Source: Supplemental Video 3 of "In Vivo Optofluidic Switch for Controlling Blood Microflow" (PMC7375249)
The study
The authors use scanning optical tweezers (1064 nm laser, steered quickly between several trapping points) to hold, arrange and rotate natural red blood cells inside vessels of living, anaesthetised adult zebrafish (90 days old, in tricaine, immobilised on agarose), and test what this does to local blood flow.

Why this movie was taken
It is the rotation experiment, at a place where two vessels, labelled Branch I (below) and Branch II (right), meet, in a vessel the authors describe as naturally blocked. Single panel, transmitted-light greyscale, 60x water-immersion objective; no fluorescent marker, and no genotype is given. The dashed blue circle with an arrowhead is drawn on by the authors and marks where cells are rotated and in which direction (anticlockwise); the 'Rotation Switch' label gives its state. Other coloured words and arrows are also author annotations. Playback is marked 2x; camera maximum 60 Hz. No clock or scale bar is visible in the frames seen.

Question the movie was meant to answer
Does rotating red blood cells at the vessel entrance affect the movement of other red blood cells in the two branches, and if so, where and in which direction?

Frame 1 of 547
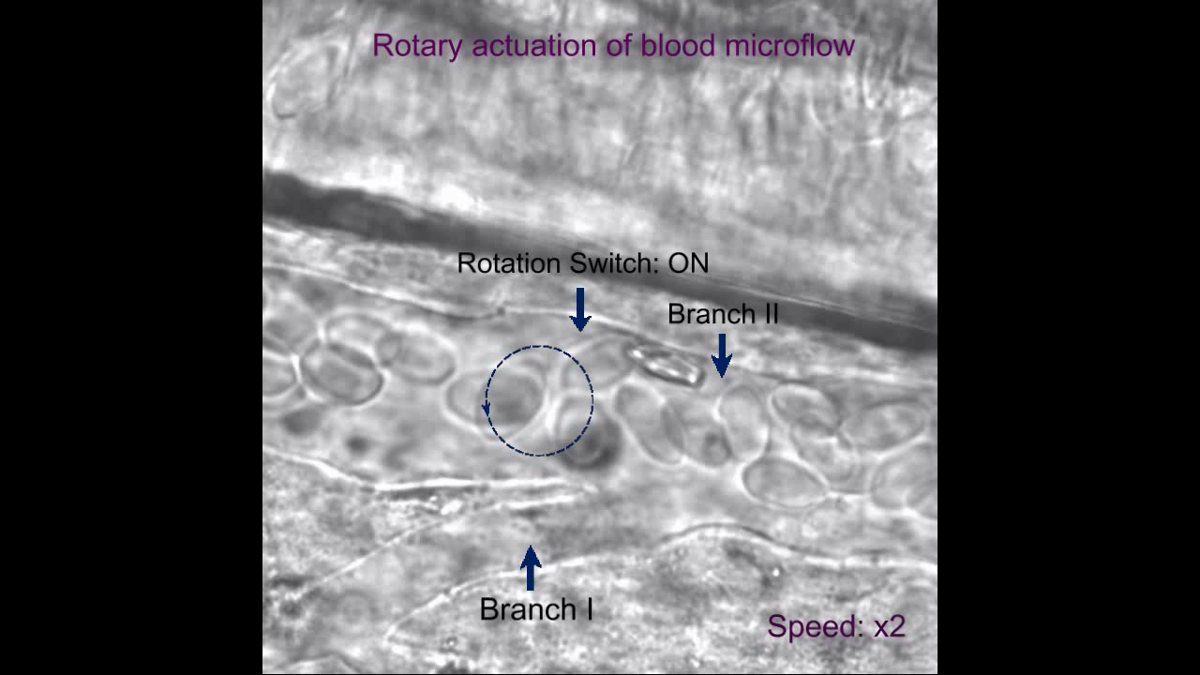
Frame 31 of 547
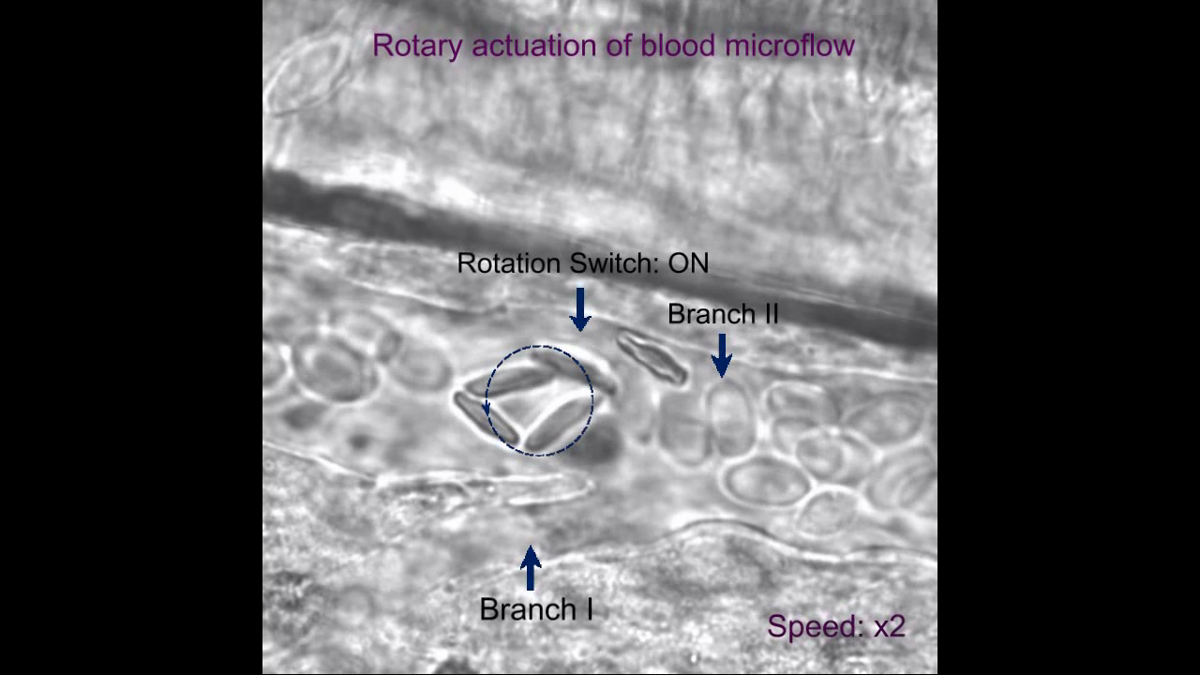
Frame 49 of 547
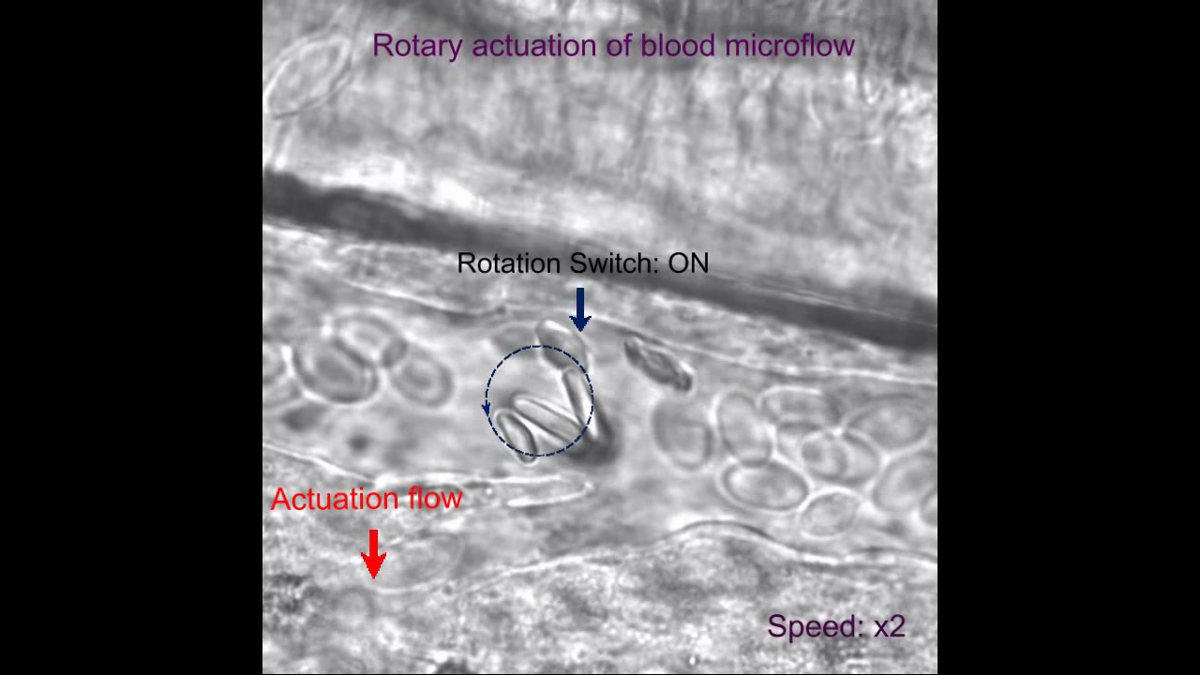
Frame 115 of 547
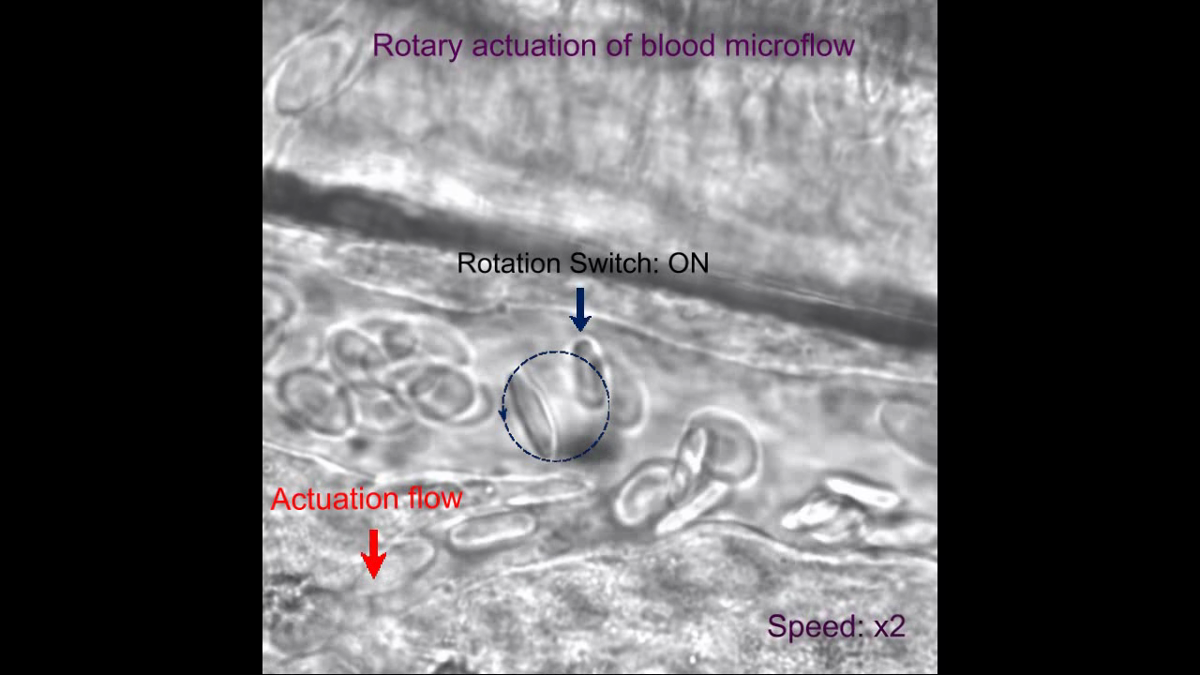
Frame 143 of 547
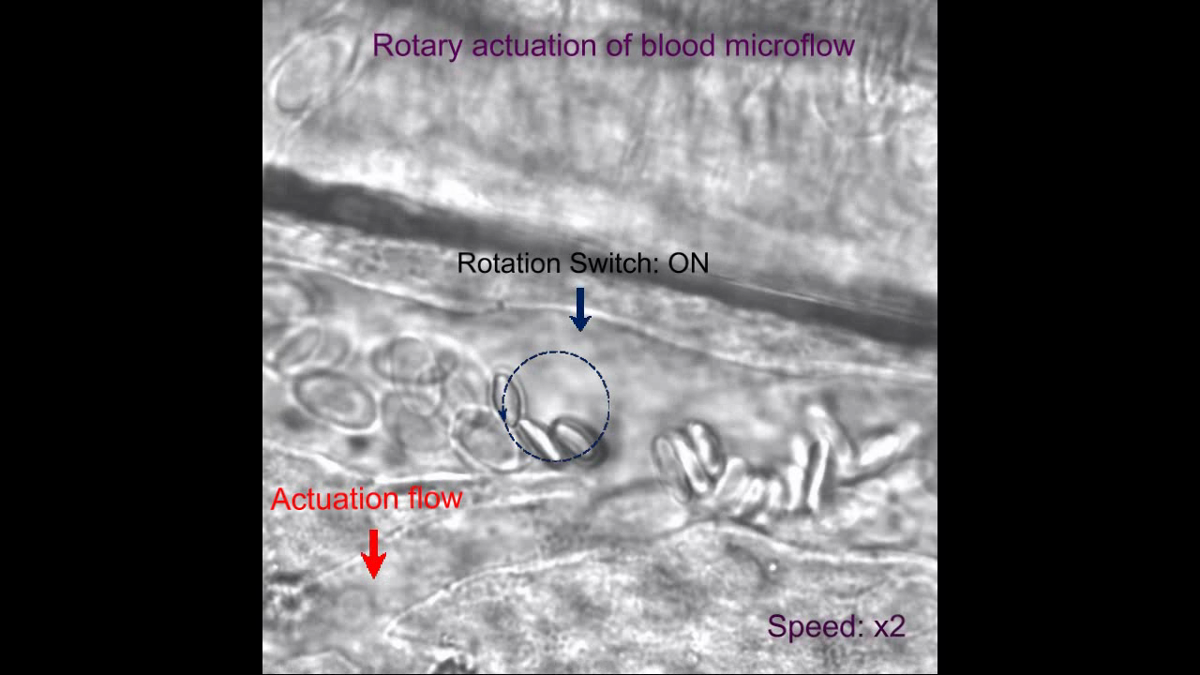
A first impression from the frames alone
Flow direction in Branch II reverses soon after the rotor loads, and later OFF flow keeps the new direction. Seen: from frame 1 to 31 the rod and the nearest Branch II ovals creep toward the junction. By frame 49 they have begun to move outward, and by 63 they are clearly farther out. The later OFF drift (297-375) is also outward, not inward as at the start. Inference: stirring, or a coincident pressure change, may have switched a nearly balanced network between flow directions, with the new direction outlasting the drive. Viscous plasma has no inertia, so persistence would need a changed resistance, released cells or a changed pressure balance. The early creep could instead be suction by trap loading, and the true pre-laser direction is unknown.

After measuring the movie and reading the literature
Idle vessel drifts backward before forward flow starts
In one nearly still fish blood vessel, seven tracked cells crept about one to two micrometres backwards, paused, then moved forward as blood began arriving from a side branch, and some forward flow continued for about five seconds after the laser rotor was marked off before nearly stopping.

The cause of this reversal cannot be tested here: the three videos contain no laser-off baseline, no reversed rotation and no plasma tracer. The backward phase occurs in one of two rotation starts, in one animal.

What is seen is small but real. With each frame registered on muscle, cells were still for eight frames. In frames 9-30, five of five Branch II cells crept toward the junction at 0.36-0.76 px/frame, and two of two left-limb cells crept the same way, away from the rotor; four fixed-tissue patches moved at most 0.07 px/frame. Frames 31-47 were a mixed standstill. Sustained outward motion then began at frames 48-52 in seven of seven cells and none of four patches. The Branch II excursion is about 1.2-2.6 um.

The first flowing Branch I cell is visible at frame 48, so the outward phase fits the authors' own actuation flow leaving by Branch II, as in Fig 4c and Fig S7. Outward flow and Branch I cells also appear together at the second start. But four of seven cells had already reached their innermost point at frames 27-30. Branch I inflow therefore does not explain why the creep stopped; the growing rotation, plasma moving ahead of cells, or ambient drift could. Shared direction on both sides of the ring argues against simple suction, and left-limb cells wander by similar amounts later, including under the OFF label.

The claim that OFF flow keeps the new direction is half right. One fresh cell, the only one available, crosses Branch II at about 9 px/frame under the OFF label without slowing before the edge. By 346-376 regional motion is 0.1 px/frame and stays near zero until about frame 456; only cells beside the former trap still edge outward. This is a run-on of about 5-6 s, not a lasting state. In Video 2 cells re-enter their original branch after release, a different experiment.

The supplement says flow "stopped immediately". The run-on disagrees, and because plasma has no useful inertia at this scale (established knowledge), it hints at a pressure difference not made by the rotor, unless labels are misplaced or footage cut (image steps at 297, 314, 351). Rotor speed could not be measured.

Network models with redundant vessels do show multiple equilibria (PMC11757897), but nothing here shows two stable states. What remains new is a brief creep and a brief run-on: mainly a caution about the stopped-vessel baseline.

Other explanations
1. Rotor as pump (authors' account: a pressure drop draws Branch I into II). FOR: inflow follows rotation in 2 of 2 starts; the creep stalls in 4 of 7 cells at 27-30, as rotation builds. AGAINST: 1 of 1 fresh cell crosses Branch II undiminished after OFF, unless rotation continued or footage is cut. My rotor-speed measurement failed, so dose dependence is untested. About 20%.

2. Trap loading pulls cells inward. FOR: timing near the first tilting of ring cells. AGAINST: 2 of 2 left-limb cells move away from the ring, and no inward phase at the second loading. About 10%.

3. Rotor flips a multistable network whose new direction persists (first reader). FOR: outward run-on of about 5-6 s after OFF. AGAINST: near zero in 346-376 and on until about 456. About 5%.

4. Fish motion moving blood. FOR: the tissue shifts 3.5 px in y and returns between about frames 25 and 50. AGAINST: no later link was tested. About 5%. Pure stage or focus artefact: 0 of 4 fixed patches reverse; under 5%.

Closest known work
Nearest opened: PMC7375249 (source). Same event; it reports the outward flow. Left as new: only the 1-2.6 um inward creep and the OFF run-on, one instance each.

PMC10646234 (living RBC microrouter, zebrafish; passages read): optically rotated RBCs steer local transport, and reversing rotation reverses it. The passages read show no backward drift or run-on after OFF.

PMC11757897 (multiple equilibria in microvascular network models; passages read): ties changing flow direction in redundant vessels to multiple equilibria, which the first reader's idea needs. Theory only.

PMC6750893 (opened, keyword search, no match): no evidence either way.

PMC5747476 (abstract only): RBC occlusion feedback in zebrafish trunk; no reversal in the abstract.

That near-zero-flow vessels change direction with small pressure changes is general knowledge; I opened no paper demonstrating it, so "known kind" rests on that.

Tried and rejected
First full load ran out of memory, redone cropped. Windowed flow measurement gave no output; regional cross-correlation replaced it: quantised to 2 px, unreliable in Branch I. Polar correlation of the rotor failed while cells visibly turned, so nothing is claimed about speed. Template tracking lost the free OFF cell near 330; blob tracking replaced it. Frame-difference activity was meant to time Branch I onset, but label changes contaminate it (46, 461), so the frames by eye were used. Withdrawn from my first version: that the turn itself falls within 1-2 frames of Branch I inflow. Only the sustained outward phase does; the innermost point is earlier in 4 of 7 cells.

